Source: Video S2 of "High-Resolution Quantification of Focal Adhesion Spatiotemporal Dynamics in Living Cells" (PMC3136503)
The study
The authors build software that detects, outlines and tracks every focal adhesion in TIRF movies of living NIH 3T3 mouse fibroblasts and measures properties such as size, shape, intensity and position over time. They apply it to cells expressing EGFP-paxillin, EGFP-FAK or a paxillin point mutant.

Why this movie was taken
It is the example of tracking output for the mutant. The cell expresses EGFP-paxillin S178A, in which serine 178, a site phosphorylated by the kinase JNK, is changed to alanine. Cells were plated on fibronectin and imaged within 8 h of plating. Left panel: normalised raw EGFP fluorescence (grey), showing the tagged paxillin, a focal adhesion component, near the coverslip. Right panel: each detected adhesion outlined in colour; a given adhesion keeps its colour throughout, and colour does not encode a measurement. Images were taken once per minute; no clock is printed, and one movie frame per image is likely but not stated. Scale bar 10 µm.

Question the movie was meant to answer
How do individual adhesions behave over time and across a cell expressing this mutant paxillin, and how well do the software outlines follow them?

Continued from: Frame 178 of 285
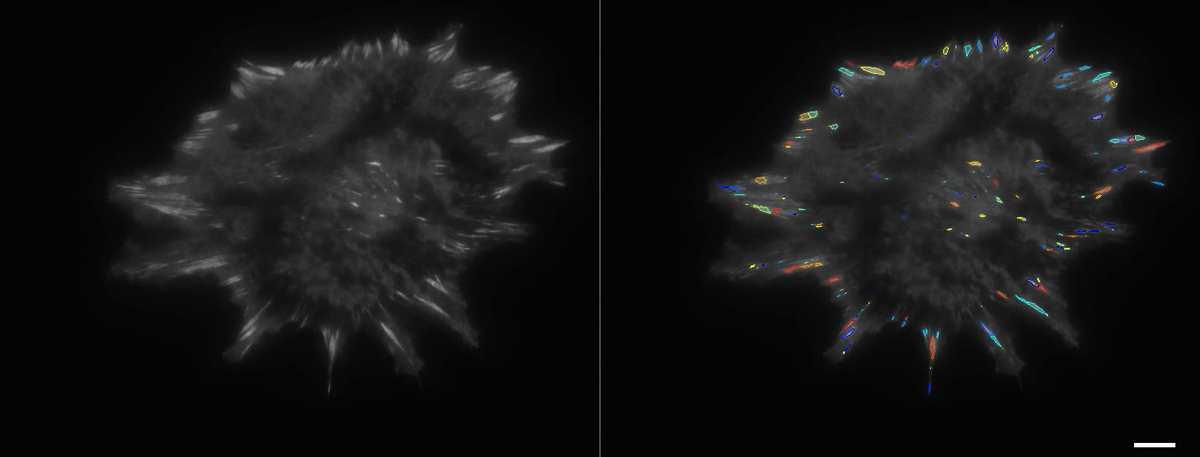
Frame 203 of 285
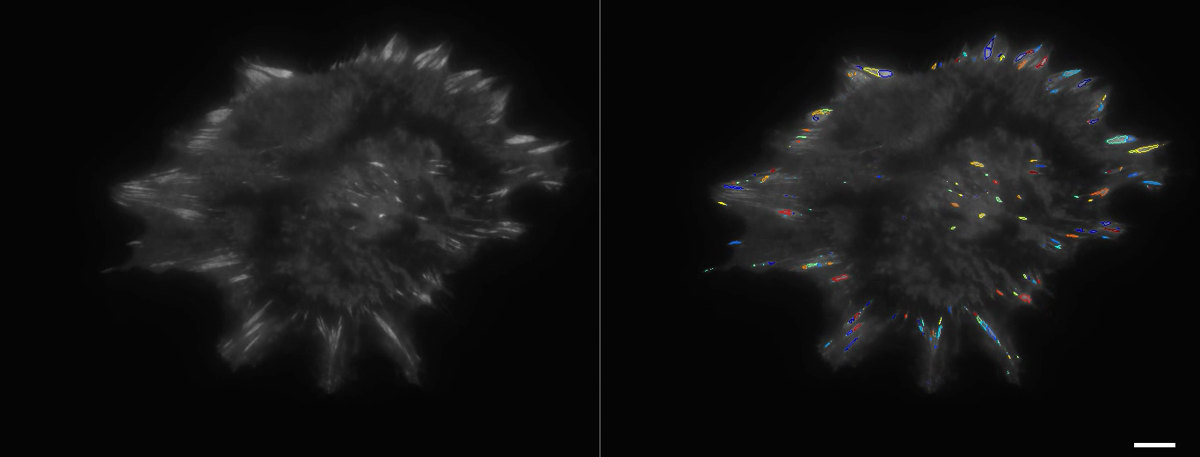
The cell dismantles another young anchor while tightening much of its margin. The recently widened lower-right spike withdraws roughly 12–14 µm, mostly between frames 186 and 199; its long mutant plaque shortens, fragments and leaves only short contacts near the base. A long plaque again proves insufficient to secure a sector.

Nearby, lamella refills the lower spike's thread while the tip holds its reach, and slender plaques extend along it, so retraction fibres are repeatedly reused. The upper-right margin pulls in by several micrometres and becomes scalloped between pointed plaques, probably because myosin draws membrane in between the surviving anchors.

Several small central plaques, by contrast, barely move and keep their tracks throughout. They sit away from the cycling edge and perhaps feel less changing load, so adhesion behaviour depends on position as well as on the shared mutation.

On the right lobe, the outermost plaque persists through several identity changes, while neighbouring outlines on the plaque beside it merge as that contact thickens.

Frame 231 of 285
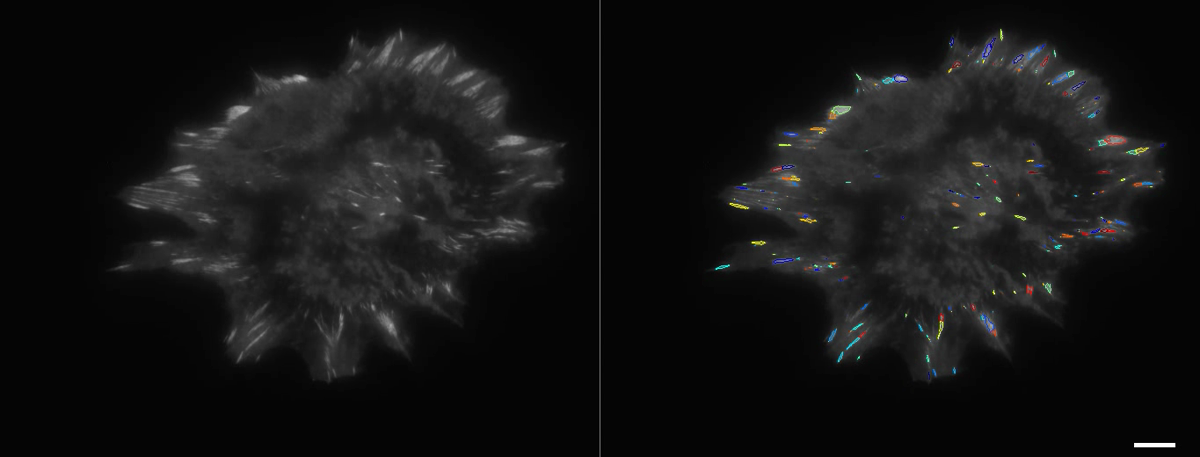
The cell splits its left margin in two by withdrawing the weakly anchored membrane between the far-left fan and the spike below. A cleft deepens by roughly 10 µm, mostly by frame 222, while both flanks hold on. Mutant plaques beside it lengthen under single tracks, probably because myosin pull along the curved edge passes to these contacts. A small plaque on the cleft's lower side appears to slide about 6 µm inward, but its track changes identity between frames 212 and 217, a broken track on a moving contact.

Nearby on the upper-left edge, neighbouring outlines merge by frame 217 over a plaque that brightens and enlarges. The corner above it pulls back to a thread, and small adhesions reappear along that fibre.

Elsewhere, the lower spike broadens into a lobe with small distal adhesions, while its right neighbour shortens by about 7 µm. The upper margin refills some scallops around surviving plaques and, at its left end, sends out a small lobe of 5 µm or more by frame 222 that then partly withdraws, so that tightening was only partly reversible.

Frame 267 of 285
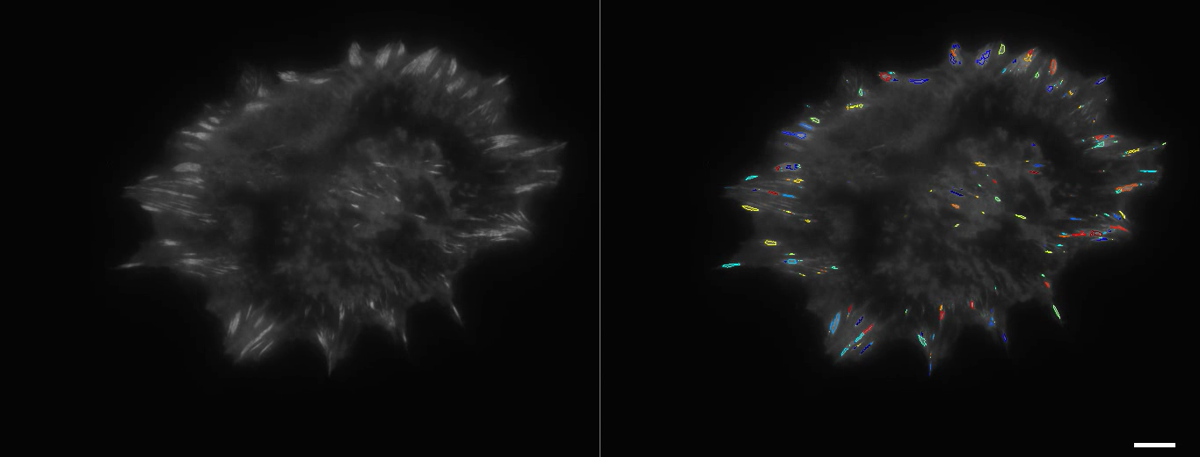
The cell first heals the cleft in its left margin, then begins to reopen it. Lamella spreads between the far-left fan and the spike below, moving the rim out by more than 10 µm, mostly by frame 249; after about frame 257 the same rim draws back 4–5 µm. Outer plaques on both flanks shift by no more than about 2 µm and keep their tracks, so the surviving anchors span the gap while actin assembly probably drives the refill. The new membrane carries little bright paxillin, which may be why it does not hold.

The large upper-left mutant plaque that had brightened fragments and fades, clearly by frame 261, without the margin collapsing; enlargement did not ensure lasting attachment. Its outline had already split by frame 243, while much paxillin remained.

The lower lobe with small distal adhesions shrinks to a spike by frame 243, which later lengthens. Its right neighbour extends about 7 µm, holds until frame 255, then retracts slightly past its starting point. The upper margin pulls in by 2–3 µm after about frame 258, mainly toward its left, its plaques looking shorter and broader, probably under contraction. Several central plaques remain fixed under their original tracks.

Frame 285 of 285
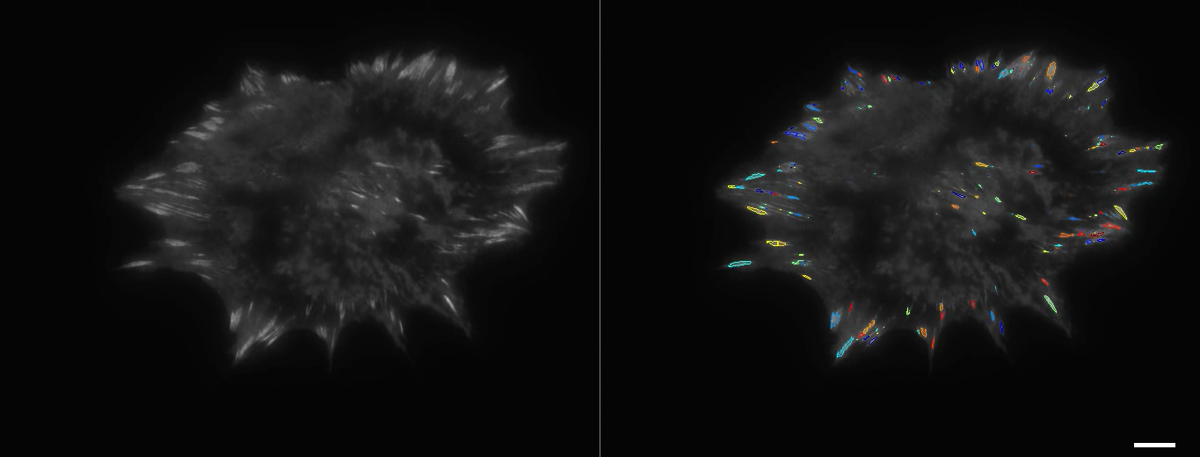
The cell ends the movie still cycling its margin, but more gently: over ten frames it now gains or loses about 7% of its footprint, against roughly 16% over the first hundred. Its upper edge, already tightening, draws in about 3 µm more toward the left, where broad mutant plaques shorten and break up, mostly after frame 279. A plaque lying along the smooth edge beside them dwindles, so tension there did not preserve it. The adjoining upper-left corner, once a retraction fibre, instead fills with several radial adhesions.

The lower-left lobe narrows around corner plaques, and the left spike's tip plaque slides about 2 µm inward under one track as the membrane below it hollows and the cleft above it deepens by about 3 µm. On the lower-right spike the tip lengthens about 4 µm while its plaque enlarges and shifts slightly inward, so edge and anchor can move oppositely.

Several central plaques stay fixed, and a small new one appears by frame 276. The mutant thus permits assembly, sliding and disassembly, with behaviour depending strongly on position. Without a wild-type cell, altered rates cannot be judged, and repeated outline splits and fusions make isolated plaques the most trustworthy tracks.

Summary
This fibroblast holds fibronectin through paxillin-containing adhesions while actin assembly probably pushes its margin out and myosin probably pulls it in. Across 285 frames (about 4.7 h if frames are a minute apart), its sectors cycled out of step, with no lasting front. Early lobes and spikes advanced (frames 1–24), then weakly anchored lobes collapsed to stronger plaques (24–36). Upper-left contacts dissolved into a retraction fibre by 63, reassembled along it by 74, and were lost by 85. One lower-right lobe released by 97; the sector beside it pushed out 8–9 µm at a little over 1 µm per frame (98–105), then narrowed to a tapering lobe edged by plaques (124). Adhesion-rich sectors failed too: the top lobe by 178 and a lower-right one by 199. A left-margin cleft opened by 231, refilled by about 257 and was reopening by 267. Throughout, mutant adhesions assembled, lengthened, slid inward, fragmented and dissolved, while several central plaques stayed put. The cycling also quietened: gains and losses per ten frames fell from about 16% of the footprint in the first hundred frames to about 7% later, and the cell shrank slightly.

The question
The movie answers partly. Individual adhesions clearly differ with position: peripheral plaques slide under one track (frames 24–36, 63–74, 85–97) or lengthen and later disassemble (124–178), while several central ones barely move (178–203, to 285). Outlines follow bright, isolated plaques well, but miss many faint ones in lobes (frame 1). In crowded regions they split, fuse or change identity over persistent paxillin (10–24, 107–124), and one moving contact changes identity (212–217), so counted births, deaths and lifetimes would partly reflect segmentation. In other cells, losing the signals upstream of serine 178 phosphorylation leaves large, static adhesions (PMC2762617), yet here many mutant adhesions turn over. The companion movie of one wild-type-paxillin cell does not settle the matter: one cell of each kind cannot show what losing the phosphorylation changes.

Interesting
First, retraction fibres were reoccupied: adhesions reappeared along one by frame 65, and lamella refilled another by 203. Residual integrin contacts may mark the path for regrowth; in other fibroblasts, adhesions on filopodial shafts elongate as lamellipodia overrun them (PMC4167701). The reuse is clear, the mechanism a guess. Imaging integrin and membrane together, then severing fibres by laser, would test it.

Second, long or numerous adhesions did not reliably secure a sector (148–178, 178–199), yet small ones lined the membrane that survived at 107–124. Load per contact may matter more than size. I am moderately confident in the pattern, less in the cause; traction-force microscopy with adhesion tracking, plus graded myosin inhibition, would test it.

Third, the cell stayed roughly radial while its outlined central adhesions rose from about 6 at frame 1 to 12 by frame 53 and about 20 by 178–231, as its margin quietened. Central adhesions may accumulate as spreading settles. They need not reflect the mutation: the wild-type cell in the companion movie has more of them from the start. That cell also begins round, but later draws one side into a smooth, adhesion-free edge, which this one never does. Confidence is low with one cell each. Compare wild-type, S178A and phosphomimetic paxillin in paxillin-null cells, blind-scored for polarity and central adhesions.

